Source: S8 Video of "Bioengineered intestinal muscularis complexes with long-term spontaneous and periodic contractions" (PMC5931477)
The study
The authors develop a serum-free medium for cells isolated from the muscle layers of mouse and human intestine, and use drugs to test which cell types take part in the activity of the cultures. Freshly isolated muscle strips serve as the native-tissue comparison.

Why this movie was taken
It is the native-tissue counterpart of a carbachol test on cultured cells. Carbachol is a cholinergic agonist, used here to test smooth muscle. Murine intestinal muscle strips, kept 6 h in DMEM with antibiotic-antimycotic at 37°C, are filmed at room temperature (22 to 25°C), 40x. The image is greyscale transmitted light, apparently phase contrast (not stated for this movie), with no fluorescent marker mentioned. One panel, two recordings in sequence, with on-screen labels. First half, 50 µM: before (movie time 00:02–00:39), adding (00:39–00:50), after (00:50–01:45). Second half, 10 µM: before (01:47–02:15), adding (02:15–02:25), after (02:25–03:19). Real time; one representative sample per concentration, n = 3 animals each. No scale bar is seen in the two frames checked.

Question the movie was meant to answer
Does the shape or movement of a muscle strip change when carbachol is added, and if so how, at each concentration?

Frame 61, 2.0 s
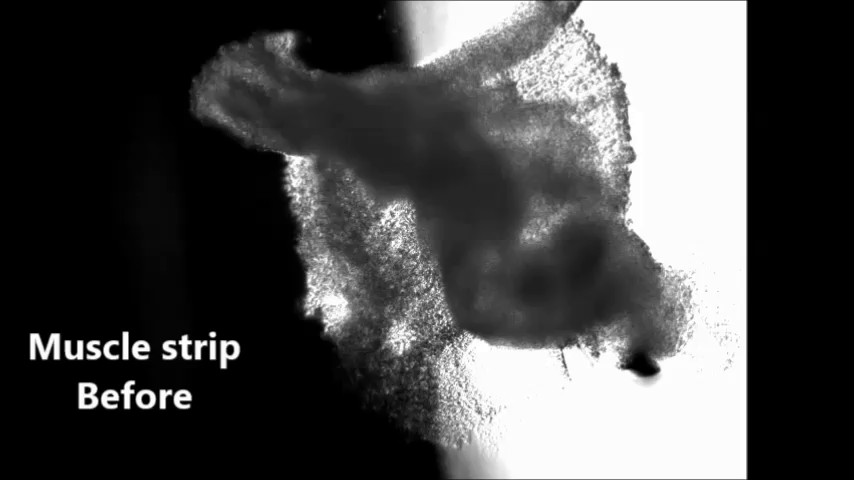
This strip is a piece of the intestinal muscle wall, which normally holds outer longitudinal and inner circular smooth muscle, with the myenteric plexus and interstitial cells of Cajal (ICC) between and among them. In intact gut, ICC generate electrical slow waves that spread into the coupled muscle, and enteric motor neurons decide how strongly each wave becomes a contraction. Excitatory neurons release acetylcholine onto muscarinic receptors. M3 drives IP3-mediated calcium release and, with M2, promotes depolarization and calcium entry; calcium-calmodulin then activates myosin light-chain kinase and the muscle shortens. Carbachol mimics acetylcholine but resists cholinesterase, so its drive can persist. The test, first at 50 µM, asks whether this pathway still works after six hours in medium. Carbachol can also act on ICC and neurons, so a response alone would not prove a purely direct muscle effect.

The strip is still drug-free. It lies as a crumpled sheet, with a dense band that is probably folded or curled muscle, flanked by thinner, granular flaps that pass more light. The curling may reflect resting tone or simply recoil after dissection. One frame cannot show whether the strip is contracting spontaneously; room temperature would be expected to slow any rhythm.

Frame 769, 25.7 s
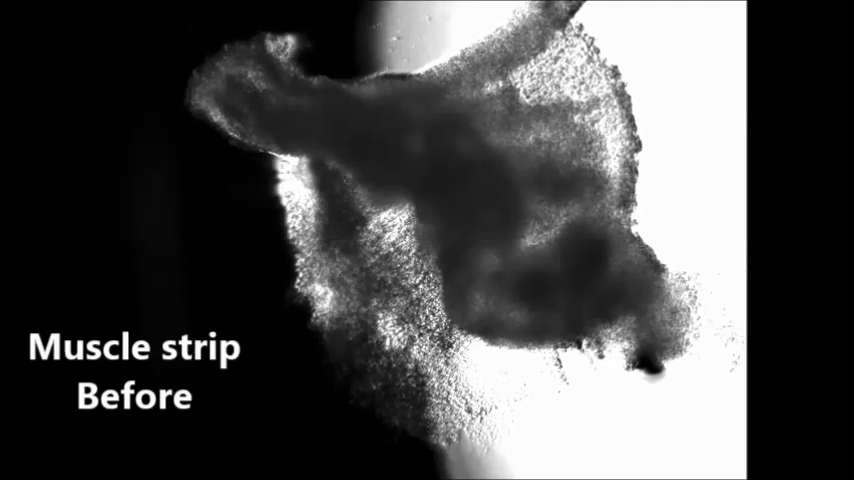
The strip is contracting and relaxing rhythmically without any drug, so its muscle is still active after six hours in medium. The thin flap beside the dense band brightens as its fold opens and darkens as it closes, and the curled free end moves with it. Five cycles pass before 25 s, crests about 4 to 5 s apart, near 3.7, 8.0, 13.0, 17.7 and 21.7 s, and each rises and falls smoothly over a second or more. The end nearest the small loose particles moves much less, so parts of the tissue deform relative to each other, which drift of the whole piece would not explain.

The likely source is slow waves from ICC opening calcium channels in coupled muscle. In the whole mouse intestine ex vivo, clustered contractions run at about 37 per minute, at the ICC slow-wave frequency and without needing nerves (PMC7817771); roughly 13 per minute here would fit cooling to room temperature. Activity arising in the muscle itself or leftover nerve input remains possible. The lit edge of the bath shifts in step with the flap, probably because the moving tissue disturbs the liquid. The folded shape persists, giving a rhythmic baseline against which to judge carbachol.

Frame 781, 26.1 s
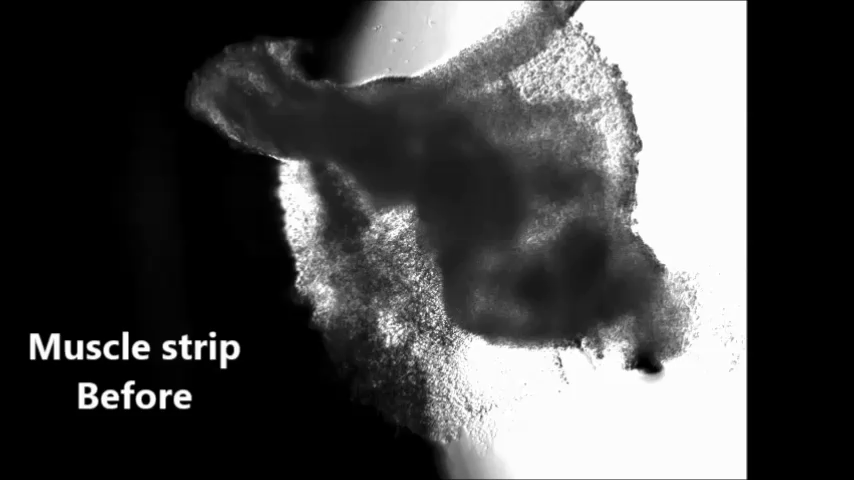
The strip is on the upstroke of another spontaneous contraction, the strongest so far, still without drug. The flap beside the dense band has been brightening since about 24.7 s and is brightest at 26.1 s as its fold is pulled open; meanwhile the curled free end shifts and its lip alters, and the dense band moves slightly. The quick change in this short interval is therefore the steep part of a movement building over more than a second.

That pace suits visceral smooth muscle, which must raise calcium, phosphorylate myosin and cycle its cross-bridges before it shortens visibly. A contraction that pulls harder on the same parts as earlier ones would fit a slow wave that opened more calcium channels or recruited more of the coupled muscle. The edge of the lit background jumps outward at the same time, as it has with earlier beats, probably because the strip tugs on the surrounding liquid. No cut in the recording is needed to explain the step. The strip remains drug-free.

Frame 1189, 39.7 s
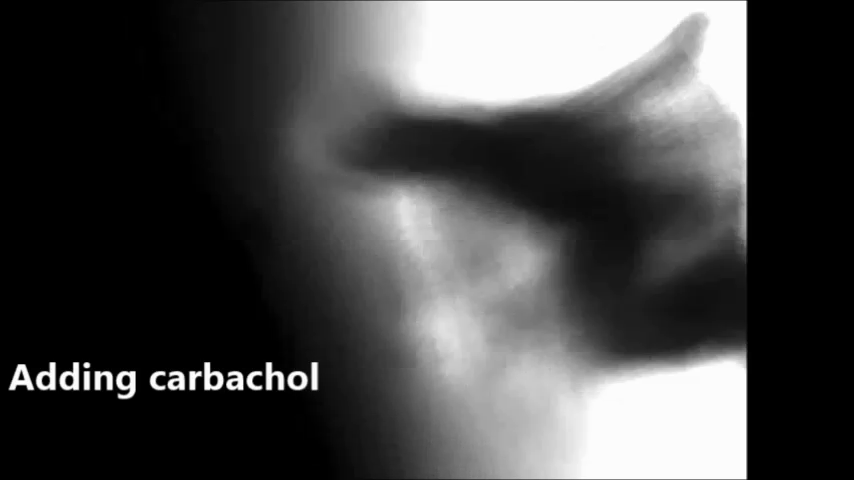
The muscle keeps beating in place until the drug arrives, and its abrupt displacement then is probably mechanical, not a response to carbachol. The strong contraction seen at 26.1 s crests by about 27 s and relaxes by about 29 to 30 s. A weak beat follows near 31 to 32 s and a stronger one near 36 s, so the rhythm continues at roughly 4 to 5 s while its strength varies from beat to beat. The curled free end and the neighbouring flap move most and the opposite end hardly at all. Varying strength at a fairly steady interval would fit pacemaker slow waves that trigger more or less calcium entry each time.

From about 39.4 s, just after the "adding" label appears, the whole strip shifts and loses focus while keeping its general layout. Incoming fluid probably lifted or pushed it. Carbachol must still diffuse into the tissue and activate muscarinic signalling, so any contraction, if already starting, cannot be separated from this disturbance.

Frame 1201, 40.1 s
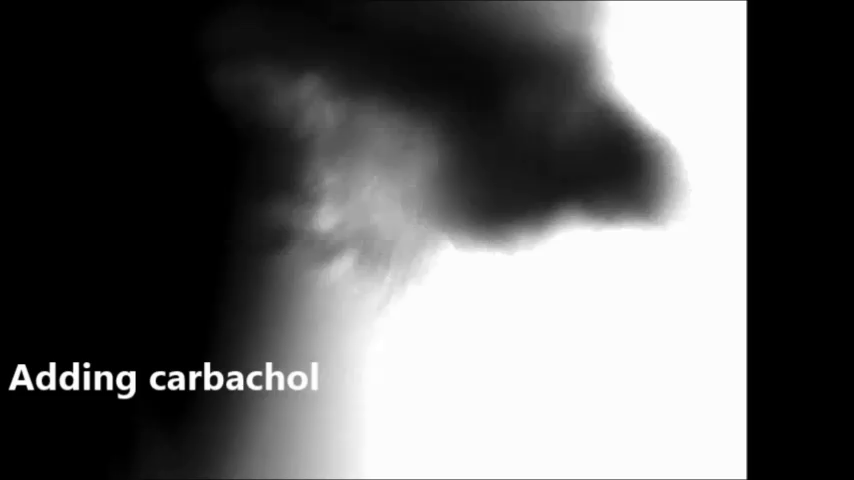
Incoming fluid is probably throwing the strip about, and this is not yet a readable contraction. In about 0.4 s the dense muscle moves a long way across the field. The pointed free flap leaves the field, and the opposite end, which had been out of view, comes back in looking blunt because it is blurred. The blunt outline is therefore a different part of the strip and does not mean that the muscle has become compact. The thin flap on the other side looks frayed. The edge of the lit background moves too, as it might if liquid were disturbing the bath surface.

In smooth muscle generally, muscarinic responses take some hundreds of milliseconds to begin even after the agonist binds, because G-protein signalling, IP3-driven calcium release and myosin phosphorylation must come first. Diffusion into a strip this thick probably adds seconds. A carbachol effect would have to be judged once the strip settles, from change that continues or persists, and its pre-drug pose may no longer be a fair reference for length.

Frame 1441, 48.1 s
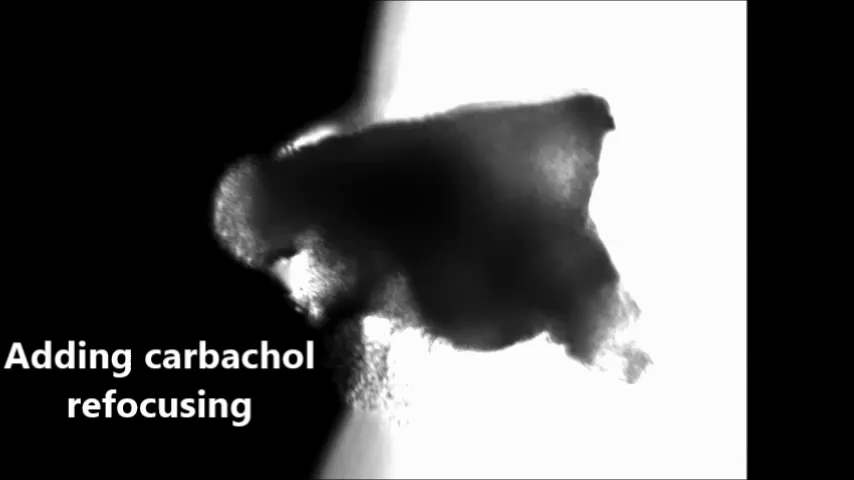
The strip may be starting to contract under carbachol, but refocusing prevents a firm reading. For the first few seconds its sharp outline barely changes, with separate, frayed bundles along the margin, so the muscle shows no obvious response, nor a clear beat of its earlier rhythm, while the drug is presumably diffusing in. The whole strip is then repositioned, and the pointed free flap that had been carried out of the field comes back into view at about 44.8 s.

From about 45.5 s, the openings at the curled end narrow, the long folded edge merges with the dense body, and the strip looks somewhat more compact across its width. The thin flap loses its fibrous look and appears shorter and granular. Muscarinic calcium release and cross-bridge cycling could draw the layers together over seconds like this, but a different focal plane or tilt could also close gaps and change texture. The pale material at the opposite tip may be loosened tissue coming into focus. Only compaction that persists or progresses at steady focus would support contraction.

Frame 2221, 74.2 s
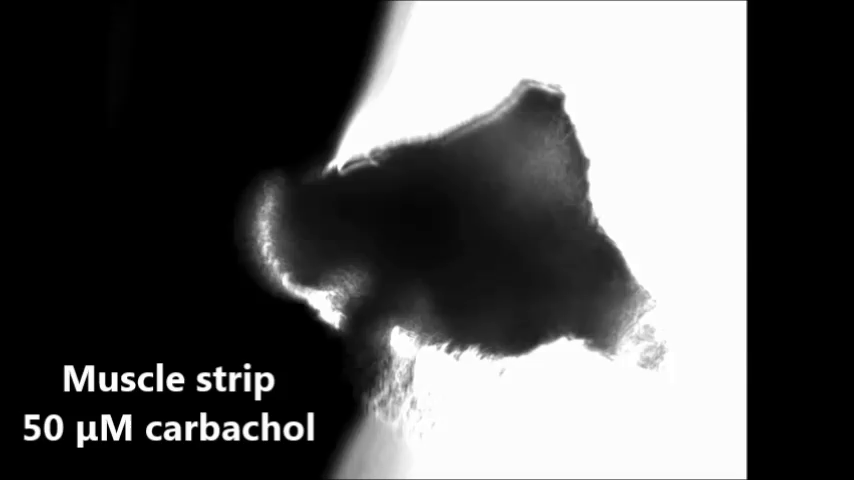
The strip now appears to be contracting under 50 µM carbachol, slowly and in a sustained way, which strengthens the tentative reading at 48.1 s. One free corner is drawn inward toward the dense body, mostly before about 65 s, with a brief pause near 55 to 56 s, then more slowly. The margin leading to it shortens by roughly a quarter and becomes concave, while the neighbouring notched edge straightens. The corner-to-curled-end distance falls by about a sixth, but the corner moves slightly away from the opposite tip. At the curled end, the translucent flap narrows into a rim, as if rolling over. The margin beside the frayed flap changes much less, so the tissue is deforming unevenly, not simply drifting.

No clear relaxation is visible. The pause could be the trough between two fading beats, but one pause is weak evidence, and the 4 to 5 s rhythm seen before drug is no longer plain. A tonic response would fit persistent muscarinic drive, with calcium release and entry starting shortening and RhoA/Rho-kinase, which carbachol activates in colonic muscle cells (PMC5625153), probably helping to hold it. Unequal pull between muscle layers or damaged regions may explain the bending. Tilt could exaggerate the shortening, and ICC or neurons may contribute.

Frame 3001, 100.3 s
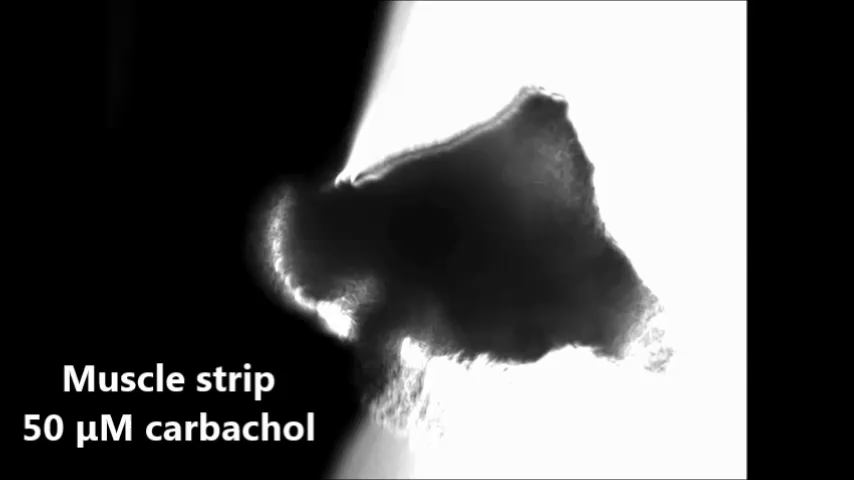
The strip is holding its contracted shape under 50 µM carbachol, and shortening has slowed to a plateau. The drawn-in corner does not spread out again and the rolled rim stays closed. The margin between them shortens only another few percent and a small fold along it flattens, mostly by about 87 s. Much of the remaining movement is shared by the whole strip, so it is probably drift.

The spontaneous rhythm is no longer detectable. From about 80 s the former 4 to 5 s movement of the curled end and the opposite tip is less than about a fifth of its pre-drug size, and no beat stands out over some four cycles' worth of time. A tonic muscarinic response would fit this: smooth muscle can hold tension with slowly cycling cross-bridges, while sustained depolarization or calcium elevation could leave slow waves little room to drive separate contractions. Internal stiffness and crowded folds may also limit movement. Shape does not measure force, though. An unloaded strip has little to stretch it back, so it could stay compact even if muscarinic drive were fading.

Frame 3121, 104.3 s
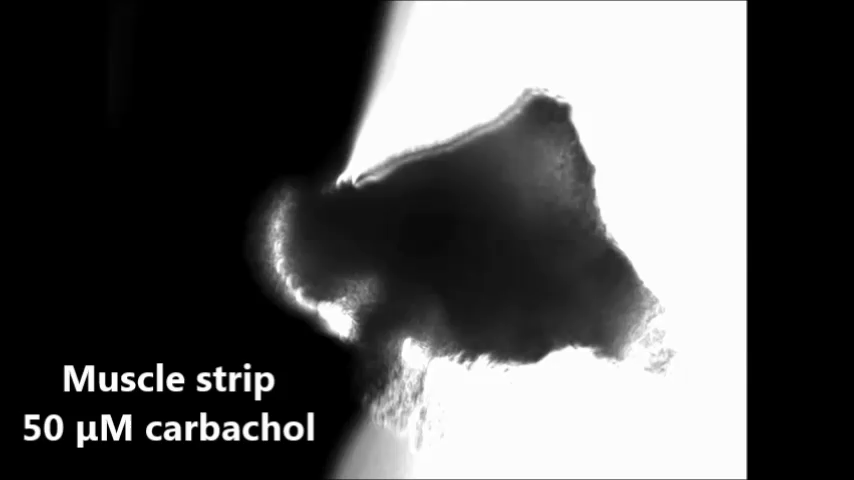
The strip stays contracted and has essentially stopped changing shape as the 50 µM recording nears its end. Over these 4 s the drawn-in corner, the concave margin and the rolled rim keep their relations to one another. The whole piece shifts only very slightly, which fits drift better than further shortening.

Four seconds is about one cycle of this strip's own drug-free rhythm, and no beat appears in it, extending the quiet period that began at about 80 s to roughly five cycles. The visible rhythm has therefore been lost during carbachol. That does not show that the pacemaker has stopped: ICC may still generate slow waves while muscle that is already shortened and stiff has little room for phasic movement.

For 50 µM, then, the picture is rhythmic movement beforehand, slow shortening over tens of seconds, then a quiet plateau. Without washout or a muscarinic blocker such as atropine, reversibility and receptor dependence remain untested in this recording.

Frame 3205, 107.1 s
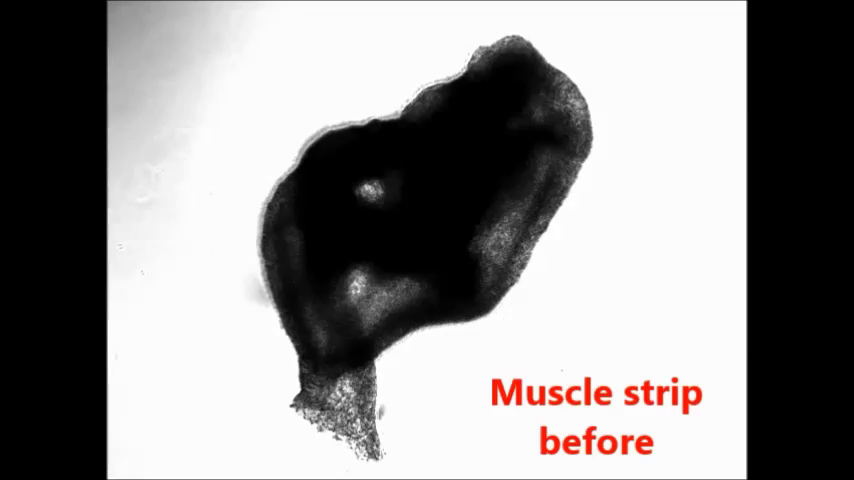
The 50 µM strip holds its contracted shape to its last frame, and a different, drug-free strip now begins the 10 µM test. The new outline is therefore not the first strip relaxing.

This strip is already rounded and compact before any carbachol. Most of its body blocks the light, probably because the muscle layers are folded or curled over one another. A few translucent patches mark thinner places, and a granular, frayed tag at one end is probably a torn, thinner layer. Resting tone or recoil after dissection could produce this form, and one frame cannot show whether the strip contracts spontaneously.

In many intestinal preparations carbachol works at around micromolar levels or below, so 10 µM should still drive muscarinic receptors strongly. A smaller shape change here would not by itself show a dose effect, because a strip that starts this compact may have less room to shorten. The patches and the tag give internal landmarks for separating deformation from drift.

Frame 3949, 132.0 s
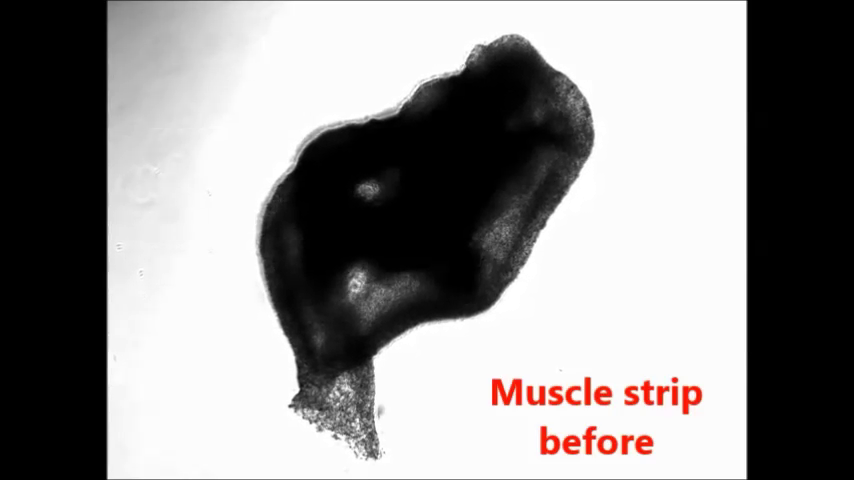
The second strip is contracting rhythmically in the drug-free period while keeping its compact overall shape. Inside the dense body, the isolated translucent patch brightens and dims by about a quarter either way, cresting at about 110.3, 113.6, 117.0, 120.7, 123.7, 127.3 and 131.0 s, or every 3.5 s. The bright spot nearer the tag does the opposite, and the distance between the two swings by several percent as the muscle draws and releases them. The rounded shoulder, the knob and the translucent margin all shift at the same rate, while the frayed tag moves least.

Opposite changes in two thin places suit overlapping layers that slide and thin in turn, which a focus change would not easily do. Slow waves from ICC are the likely pacemaker, about 17 per minute here, somewhat faster than in the first strip. The outline changes by only a percent or two per beat, probably because the folded, already compact strip has little room to shorten. There is no large progressive shortening beforehand, so a sustained inward pull after 10 µM carbachol would stand out clearly.

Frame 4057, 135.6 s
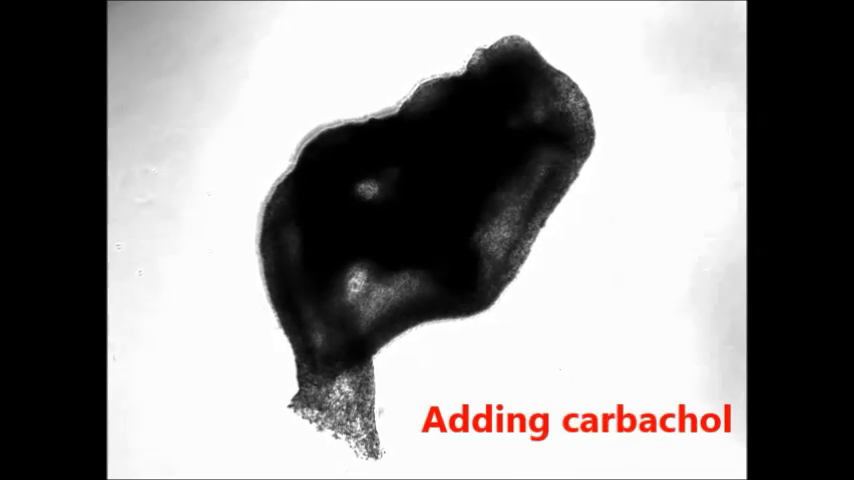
The second strip is in the middle of its slow spontaneous rhythm as carbachol addition begins, and nothing here can be called a drug response. Its outline, folds and frayed tag keep their relations from 132.0 to 135.6 s. Within that steady shape one weak beat passes: the isolated patch dims until about 133 s and brightens again by about 134.8 s, while the spot nearer the tag does the reverse. The timing matches the 3.5 s rhythm already established, though this beat is smaller than most.

Soft shading appears at the far edge of the bath as the label changes to "adding", probably the shadow of a pipette or a disturbed liquid surface. Unlike the first strip, this one has not yet been pushed or thrown out of focus, so its resting shape and rhythm remain good references. Whether 10 µM has reached the tissue is unknown. Even then, diffusion through the folded layers and muscarinic signalling should delay any shortening.

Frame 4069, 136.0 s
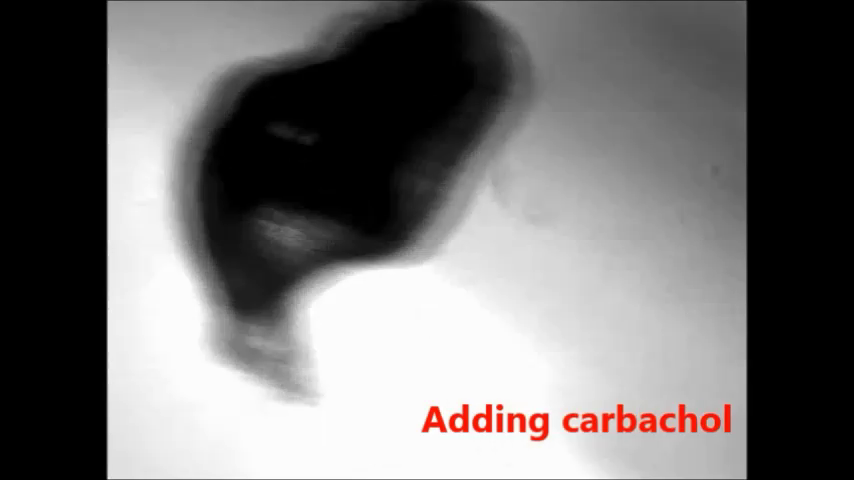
Incoming fluid has probably shoved the second strip bodily, as happened with the first; this is not a contraction. In about 0.4 s the isolated translucent patch, the larger patch nearer the tag, the corner of the dense body and the frayed tag all move in the same direction by nearly the same distance. The spacing between the two patches is essentially kept, whereas active shortening would draw such landmarks together. The patches are smeared into streaks and the margins are blurred, so the tissue is still moving fast and has probably also left the focal plane. The slightly altered tag could simply be trailing in the flow.

Carbachol may only now be reaching the surface, and muscarinic calcium release and myosin phosphorylation are unlikely to have shortened the muscle visibly yet. The strip is no longer in its resting pose, but the patch spacing remains a useful pre-response reference once it settles into focus.

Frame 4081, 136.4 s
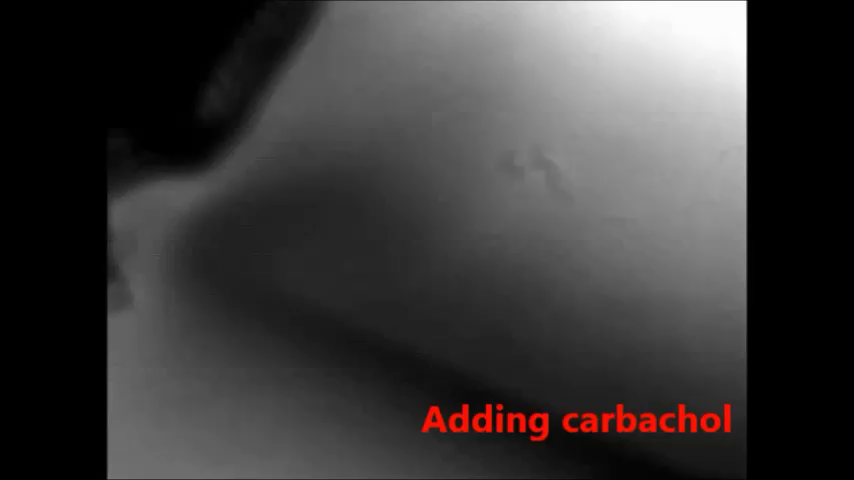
The second strip is still being carried passively, now largely out of view, so its muscle cannot be assessed for a carbachol response. In about 0.4 s the corner of the dense body and the visible tip of what is probably the frayed tag travel a similar distance in the same direction. Their spacing is roughly kept and the adjoining straight margin holds nearly the same slope, so the whole piece has moved with little deformation. Contraction would instead draw these parts together, and smooth muscle could hardly produce so large a move this fast.

A broad, tapering shadow now crosses the bath, probably the out-of-focus pipette delivering carbachol. Its outflow probably pushed the strip, although a nudge to the dish is possible. Drug is probably only now reaching the outermost muscle. The two inner translucent patches that showed the rhythm are out of view; only the translucent band just inside the straight margin is faintly visible, so the 3.5 s beat cannot be followed here.

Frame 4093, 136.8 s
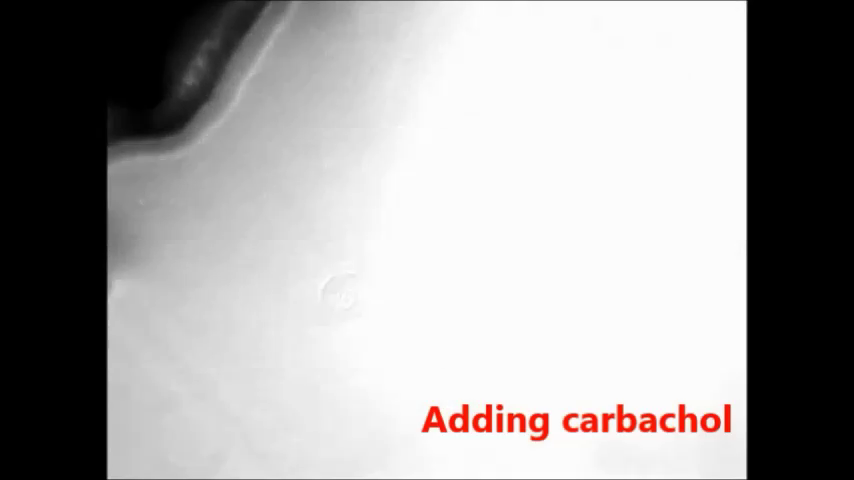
The second strip is still in the injection disturbance and shows no readable contraction. The dense corner and the pale band just inside the straight margin shift the same general way, then hold nearly still by 136.8 s. A quick, shared step followed by a pause fits a last push from the fluid, whereas a muscarinic contraction should build progressively over seconds.

The pipette's shadow has gone and light floods back, so the brighter band need not mean thinner or relaxed muscle. The sharp rim along the margin is probably an optical fringe or a thin tissue edge, so it cannot be used to measure shortening. Carbachol is probably now at the strip's surface and diffusing inward, but most of the muscle lies out of view.

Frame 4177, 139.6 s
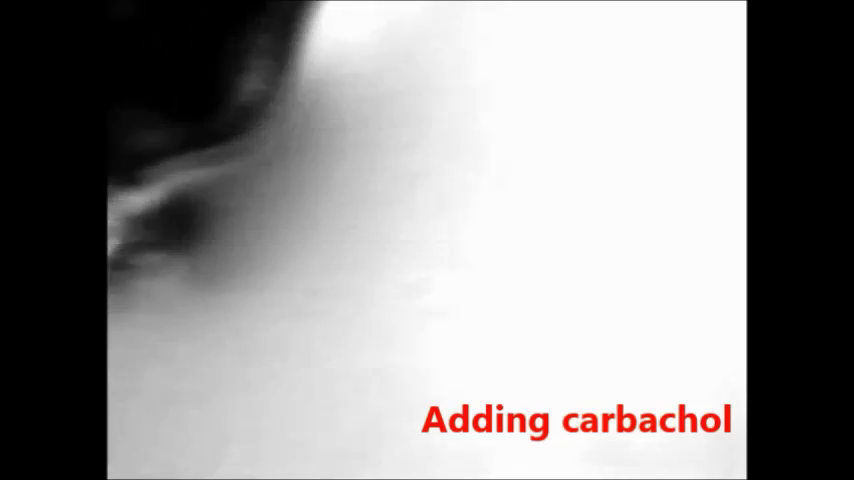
The second strip settles for about two seconds and is then carried back toward the field, still without a readable response to 10 µM carbachol. The visible margin swings slightly inward and steepens, and the corner becomes blunter, mostly by 137.3 s. The pale patch keeps roughly its spacing from the rim, and the slowing fits a piece coming to rest after the push, since early contraction should build with time. A very small first shortening cannot be excluded with so little muscle in view.

Between 139.2 and 139.6 s the corner, the patch and what is probably the blurred tag beside it shift the same way. A small round particle in the bath, which had stayed put while the strip settled, seems to shift with them, so the operator is probably recentring the dish, though flow is possible. The streaked margin reflects this motion. Carbachol has probably been diffusing inward for a few seconds, so muscarinic signalling may be beginning in the outer layers, unseen.

